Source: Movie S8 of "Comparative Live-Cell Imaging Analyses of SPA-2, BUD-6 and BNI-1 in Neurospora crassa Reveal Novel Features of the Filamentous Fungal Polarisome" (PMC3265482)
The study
The authors film fluorescently tagged versions of three proteins, SPA-2, BUD-6 and BNI-1, whose yeast relatives form the polarisome (a complex that organises actin and secretion for polarized growth), at many developmental stages of the filamentous fungus Neurospora crassa, and examine deletion mutants.

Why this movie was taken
It belongs to the part on vegetative hyphal fusion, the process by which hyphae within a mature colony can become connected. The cells are living fusion hyphae in a strain with otherwise normal colony growth that carries BUD-6 (an actin-interacting protein) tagged with GFP, expressed from the ccg-1 promoter. There is one greyscale fluorescence panel; brighter means more BUD-6-GFP. The printed clock runs from 00:00 to 41:14 (read as min:s) over 98 frames, about 25 s apart if evenly spaced. The scale bar is 5 µm according to the matching figure.

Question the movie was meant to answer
Where is BUD-6-GFP in the two hyphae over time, does its distribution change, and how does that relate to what the hyphae do?

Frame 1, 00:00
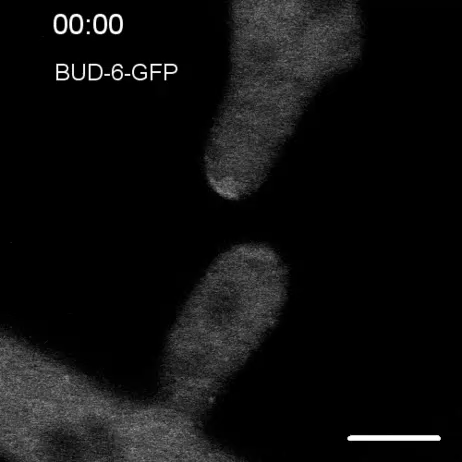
Two fusion hyphae of one Neurospora colony face each other tip to tip across a gap of roughly 2.5 µm. The lower is a short side branch of a wide parent hypha, and the upper is a blunt tip extending from a larger compartment. In such pairs, each tip is known to sense its partner through diffusible signals, steer toward it, stop on contact, then locally remodel the wall and merge membranes so that cytoplasm becomes continuous. Steering requires each cell to choose where on its cortex secretory vesicles deliver membrane and wall enzymes. BUD-6, by analogy with yeast, helps the formin BNI-1 nucleate the actin cables that guide those vesicles, so its position should report where growth is aimed.

At this moment both cells are separate and already polarized, though unequally. The upper tip concentrates BUD-6-GFP in a compact cortical cap, off-centre on its apex, while the lower tip carries only a faint, broad crescent. The rest of the BUD-6 is diffuse in the cytoplasm, perhaps partly because the ccg-1 promoter overproduces it, and rounded compartments, probably vacuoles or nuclei, exclude it. Neither cap is clearly centred on the partner, so the aim may still be adjusting. The movie will test whether BUD-6 shifts as the tips home, and whether it persists after contact.

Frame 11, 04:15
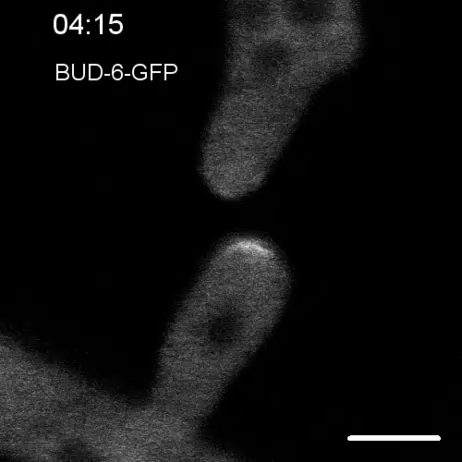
The balance of apical BUD-6 shifts from the upper hypha to the lower one. Both tips carry distinct caps by 01:16 and again at 02:07, but afterwards the upper cap fades almost to cytoplasmic level, while the lower crescent, after a brief dip near 03:00, returns as the strongest in the pair. BUD-6 therefore seems to be exchanging between cortex and cytoplasm within a minute or so rather than sitting in a fixed scaffold, though small focal drift could hide or reveal such thin caps.

The lower branch, now better polarized, has advanced about half a micrometre, while the upper tip has not measurably moved. That fits BUD-6 marking the site where actin-guided secretion builds new membrane and wall. In fusing germlings, the signalling proteins MAK-2 and SO alternate at the tips out of phase, in a cycle of about 8 minutes [PMC4238974]. A similar alternation may operate here, but the shared bright phase and a single shift do not establish it.

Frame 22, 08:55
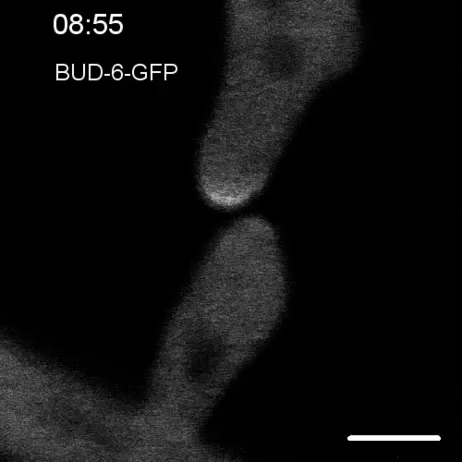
BUD-6 swings back to the upper hypha as the two tips close on each other. The upper cap begins to return at 05:06, is clear by 05:31, and grows into a strong crescent spread across the apex. The lower cap overlaps with it for about a minute, shrinks to a small apical spot by 05:57, is weak by 06:48 and is gone by 07:13. The stronger cap thus goes from upper to lower and back in roughly seven minutes, close to the MAK-2 and SO cycle in germlings. One full swing with overlapping caps cannot prove a rhythm, nor show what drives it.

The gap falls from about 1.9 µm to under 0.5 µm. The upper tip advances about 0.6 µm, nearly all after its cap has returned. The lower advances about 1 µm, yet two-thirds of that comes after its cap has faded, so cap strength and growth are only loosely linked. Vesicles already delivered, or BUD-6 too sparse to detect, probably sustain that extension while turgor stretches the freshly softened apical wall. The tips remain separate and slightly offset.

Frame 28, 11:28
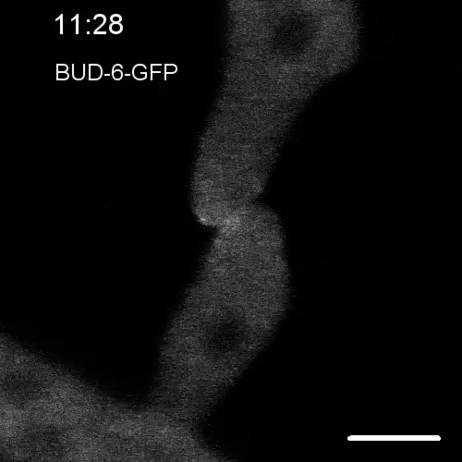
The two hyphae touch, and BUD-6 is redirected from the growing apices to the contact site. The upper cap stays strong until 09:46, while a faint crescent returns on the lower tip's shoulder, away from its partner; this overlap argues against strict alternation. Around contact, at about 10:12, both distal patches weaken. BUD-6 then gathers at the shared boundary, forming a bright band along it by 11:03. Contact probably resets each cell's polarity site, so that actin-guided secretion can supply enzymes that locally loosen the wall.

The tips do not stop at first touch. Each advances a further few tenths of a micrometre, so they slide slightly past one another and flatten into an oblique junction. By 11:28 the band is dimmer and patchier, with a small spot on the upper tip's free edge, so recruitment still fluctuates. Because both cells contain BUD-6-GFP, and optical resolution cannot separate their adjacent cortices, neither each cell's share nor cytoplasmic fusion can be judged yet.

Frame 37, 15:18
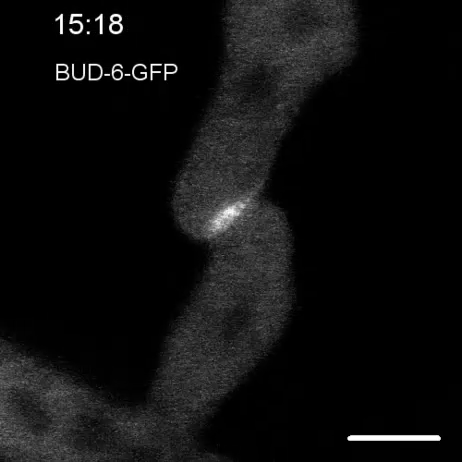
The pair commits BUD-6 to the contact site. The spot on the upper tip's free edge is gone by 11:54, and although the junctional band dips and becomes patchy at 12:45, it recovers by 13:36 and is brightest at 15:18. The surrounding cytoplasm does not brighten with it, so this is probably net recruitment, now steadier than before contact. The band is strongest in the middle of the junction and close to 1 µm thick, which could mean both cortices contribute or simply that the interface is tilted. BUD-6 there probably helps anchor actin cables that bring wall-remodelling enzymes and membrane fusion machinery.

The tips still change shape: the upper one bulges roughly 1 µm outward past its partner, lengthening the junction slightly, although its free flank has no visible BUD-6. Turgor acting on recently softened wall, or the two cells pushing against each other, could explain this. The band remains unbroken, with no sign of an open pore.

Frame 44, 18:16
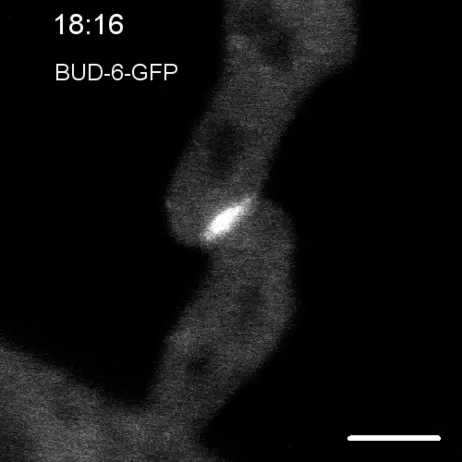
The paired hyphae now reinforce their shared polarity site: BUD-6 builds at the junction well beyond its earlier level. The band weakens somewhat between 15:43 and 16:34, then intensifies from 17:00 onward, first in its middle and then along more of its length, until its centre saturates at 18:16 and hides the true peak. Both cytoplasms stay about as bright as before, supporting continued net recruitment. Self-reinforcing polarity signalling probably drives this, concentrating actin-guided delivery of wall-degrading enzymes and membrane where a pore must open.

The upper tip still bulges about 0.5 µm farther past its partner, so expansion has slowed without stopping, even though BUD-6 is concentrated at the contact. Meanwhile, a BUD-6-excluding compartment in the upper hypha, a nucleus or vacuole, stays nearly still until 17:00 and then travels almost 4 µm toward the junction in under a minute. So quick a run fits a burst of cytoplasmic flow or motor transport, but the compartment stops short of the unbroken band, so its movement does not show that the cytoplasms have joined.

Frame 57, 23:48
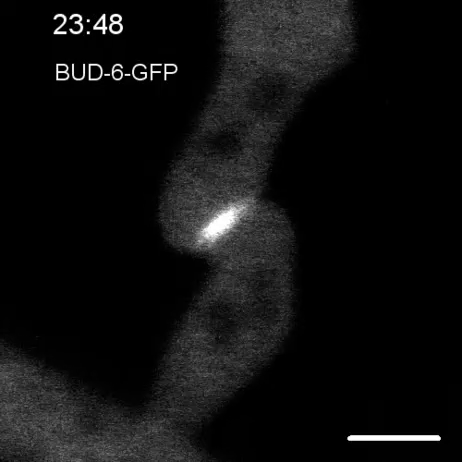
The paired hyphae keep renewing their shared polarity site rather than holding it constant. BUD-6 stays confined to the junction for more than five minutes, but its amount there peaks at 18:42, falls by about 40% by 20:24, and has mostly recovered by 22:57, when the band is also longer. Saturation at the centre means the real swing is at least this large. BUD-6 exchanged within minutes before contact, so this sag and recovery probably reflects a changing balance of loss and recruitment, although a small focal shift could add to it. Continued recruitment would keep actin-guided delivery of wall-degrading enzymes aimed at one spot while two walls are thinned, a slow step that this marker cannot show.

The upper tip bulges only about another 0.3 µm, so growth past the partner is nearly over. BUD-6-excluding compartments keep moving in both hyphae: one in the lower hypha comes within about 3 µm of the band at 19:07, lingers within 4 µm until 20:24, and then probably retreats to about 6 µm by 21:15. None crosses the unbroken band, so cytoplasmic continuity remains undemonstrated.

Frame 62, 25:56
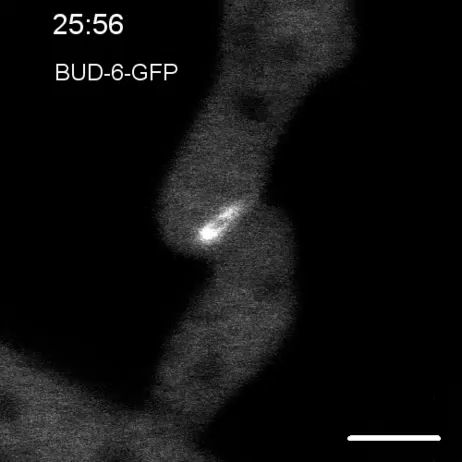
The paired hyphae probably begin to open a pore: BUD-6 clears from the middle of their shared polarity site and is left around a growing gap. The band is still solid at 24:14, turns mottled at 24:39, and from 25:05 has a dim centre flanked by two thin strands roughly half a micrometre apart. The brightest points at the two ends of this loop move from about 1.1 µm apart at 25:05 to about 1.5 µm at 25:56. A site that was simply shutting down would dim in place, so this outward spread favours BUD-6 carried on the rim of a widening opening, seen obliquely as a narrow loop. In another movie of this study (Movie S10), the authors describe the formin BNI-1 as an opening ring when germlings form a fusion pore.

BUD-6 could instead be clearing outward before the membranes join, with the two cortices resolved as separate strands. The rim is uneven: it stays saturated at the end nearest the upper tip's bulge while the opposite half fades.

BUD-6-excluding compartments reach the junction, in the lower hypha at 24:39 and in the upper near 25:30, but none can be followed across, so cytoplasmic continuity remains unproven.

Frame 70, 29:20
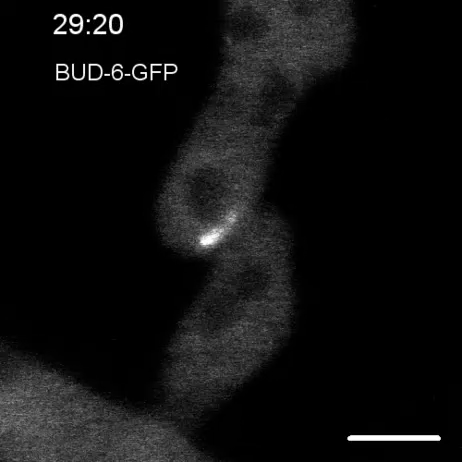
The BUD-6 loop at the junction keeps widening for about three minutes. Its two ends, about 1.5 µm apart at 25:56, are about 1.8 µm apart by 28:54, while the outlines of both hyphae hardly change, so the spread is not the junction itself growing. BUD-6 retained on the rim of an expanding pore would behave this way.

The cytoplasm also becomes more mobile. Before contact and during the band's build-up some BUD-6-excluding compartments could be followed for a minute or more; now, in both hyphae, they are largely rearranged from one frame to the next, as they are in the streaming parent hypha throughout. Cytoplasmic flow is known to follow once fusing hyphae merge [PMC4238974], so this supports continuity. It is not proof, because mobility was already rising several minutes before the loop appeared and no compartment is seen crossing.

At 29:20 BUD-6 forms one narrower arc, bowed about 0.3 µm toward the lower hypha, and the strand on the upper hypha's side is no longer distinct. A round BUD-6-excluding compartment about 2.5 µm wide, probably a vacuole, sits just behind the arc in the upper tip. It may be pressing on a flexible interface or pore edge, or a focal shift may graze one side of the rim; a single frame cannot decide. The upper tip's outward bulging has essentially stopped.

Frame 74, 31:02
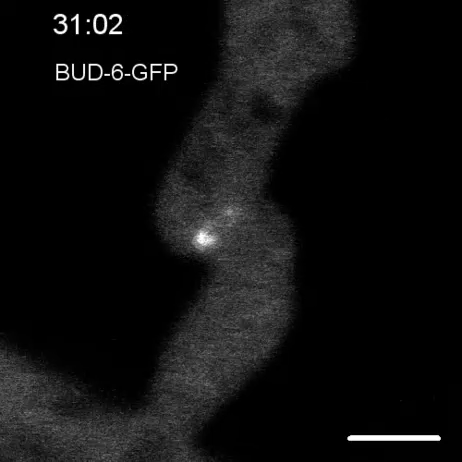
The junction now loses BUD-6 from most of its middle, leaving concentrations at its two ends. The single arc at 29:20 did not last: by 29:45 both ends and a dim centre were back, so that frame showed a temporary bowing or focal shift. A similar narrow arc forms at 30:36, again with a BUD-6-excluding compartment close behind it in the upper tip. That fits a flexible interface being pressed from that side, though two coincidences cannot prove it.

By 31:02 the strands have nearly faded to cytoplasmic level, leaving a strong spot beside the upper tip's bulge and a weak one at the opposite end. The two are now about 2 µm apart, only slightly more than at 28:54, so the widening has almost finished. Two spots of this kind are what the rim of an open pore would look like in cross-section. Uneven disassembly of the polarity site could also leave two spots, but would not by itself explain their earlier movement apart. No compartment is seen crossing, so an open pore is likely rather than shown.

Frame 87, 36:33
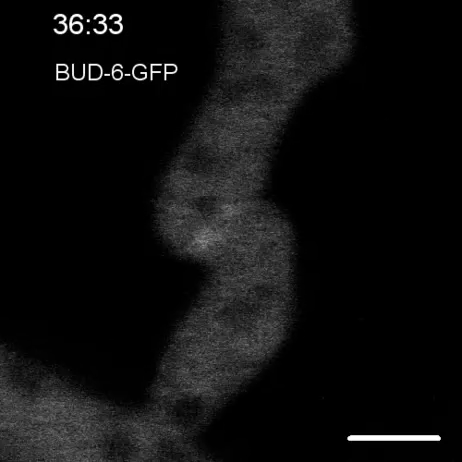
The pair is dismantling its shared polarity site, with BUD-6 lasting longest at the two ends of the junction. The fading of the strands at 31:02 was only temporary: they surround a dim centre again at 31:53 and still do, more weakly, at 32:44. By 34:00 the strong end beside the upper tip's bulge is broader and less intense, and by 35:42 two diffuse patches flank a middle no brighter than cytoplasm. At 36:08 a thin continuous band briefly spans that middle again, and at 36:33 it is gone and the end patches are faint. The brief band could be one side of a ring-shaped rim passing through focus, or a short return of BUD-6; either way the middle is not cleared in every view.

BUD-6 probably returns to the cytoplasm as actin-guided secretion here is no longer needed. Bleaching can contribute little, because the cytoplasm does not dim over the same minutes. The patches stay about 2 µm apart, as expected if they sit on the rim of a pore that has stopped widening. Small BUD-6-excluding compartments lie beside this gap, on the lower side at 35:42 and the upper at 36:33. That is suggestive of an open passage, but neither is tracked across, so continuity is still inferred.

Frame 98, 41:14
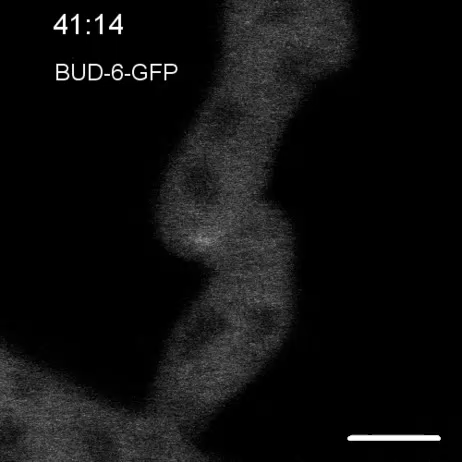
The pair has nearly finished dismantling its shared polarity site, and BUD-6 survives mainly at the end beside the upper tip's bulge. This patch rebrightens at 37:24 and again at 38:41 before weakening, so some recruitment must continue there. The opposite patch is barely visible by 39:06. At 39:57 and 40:22 a very faint band still runs from the persistent patch along the line of the former junction, so a last trace of BUD-6, or of a boundary, remains there. At 41:14 it is no longer distinct, and the remaining patch is a weak, flattened crescent.

In that last frame the cytoplasm beside the crescent looks uniform across the former band. Along with BUD-6's earlier retreat to two separating ends, this probably reflects an open pore with residual BUD-6 on part of its rim, perhaps where wall or membrane is still being finished. BUD-6-excluding compartments lie on both sides of the junction at 39:06 and change position within a frame, yet none is tracked across, so fusion remains likely rather than shown. Neither hypha changes its outline or forms a new BUD-6 cap, so growth here has ended after BUD-6 moved from tips to contact, then to its edges.

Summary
Two hyphae of one colony find each other, join and probably fuse, and BUD-6 marks where each stage is directed. By analogy with yeast, BUD-6 helps the formin BNI-1 build actin cables that guide secretory vesicles. From 00:00 to about 09:46, shifting apical caps of BUD-6 strengthen and fade in each tip within minutes while the gap of roughly 2.4 µm closes. The tips touch at about 10:12. BUD-6 leaves their distal patches and gathers at the contact by 11:03, then builds to a saturated band by 18:16 that persists, sagging by about 40% and recovering, to about 24:14. This probably keeps delivery of wall-degrading enzymes and membrane focused on one site. From 24:39 the band's middle clears, and its two bright ends move apart from about 1.1 µm at 25:05 to about 2 µm by 31:02, as the rim of a widening pore would. Compartments in both hyphae then rearrange faster than before. The rim fades, and by 41:14 only a weak crescent persists beside the upper tip's bulge. An open pore is likely, but no compartment was tracked through it.

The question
The movie answers clearly where BUD-6-GFP is and that its distribution changes. It occupies the facing tips before contact (00:00 to 09:46), the shared interface afterwards (11:03 to 24:14), then a hollow loop whose ends separate (25:05 to 31:02), and finally fading patches at those ends. How this relates to behaviour is answered partly. Redirection coincides with contact, and the widening loop fits pore opening from about 25:05. However, cap strength did not match extension closely: the lower tip made two-thirds of its final advance after its cap had faded by 06:48. Fusion itself lacks a membrane or cytoplasmic-mixing marker, and both cells carry the same label, so neither the moment of membrane fusion nor each cell's share can be resolved.

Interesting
First, the stronger cap passes from upper to lower tip by 04:15 and back by 06:48, a swing of about seven minutes. MAK-2 and SO alternate in germlings with a cycle of about 8 minutes [PMC4238974], so shared control is possible. Confidence is low, because caps overlap and few swings occur. Co-imaging BUD-6 with MAK-2 or SO in many pairs, in three dimensions, would test it.

Second, the upper tip bulges roughly 1.7 µm past its partner between 11:28 and 23:48, with no visible BUD-6 on that flank, while the lower branch shifts up to about 0.6 µm the opposite way. Turgor may stretch wall softened earlier, and the two cells may push against each other. The movement is clear, the cause uncertain. Imaging vesicles and new wall, with mild osmotic shifts, could separate stretching from secretion.

Third, the BUD-6 loop widens for about six minutes and then stays near 2 µm, lasting longest at one end. It may mark, or help finish, the rim of a pore of set size. The widening is clear; that it is a pore is an inference. Z-stacks with a membrane marker, plus cytoplasmic dye exchange, would show whether the loop borders an open pore.

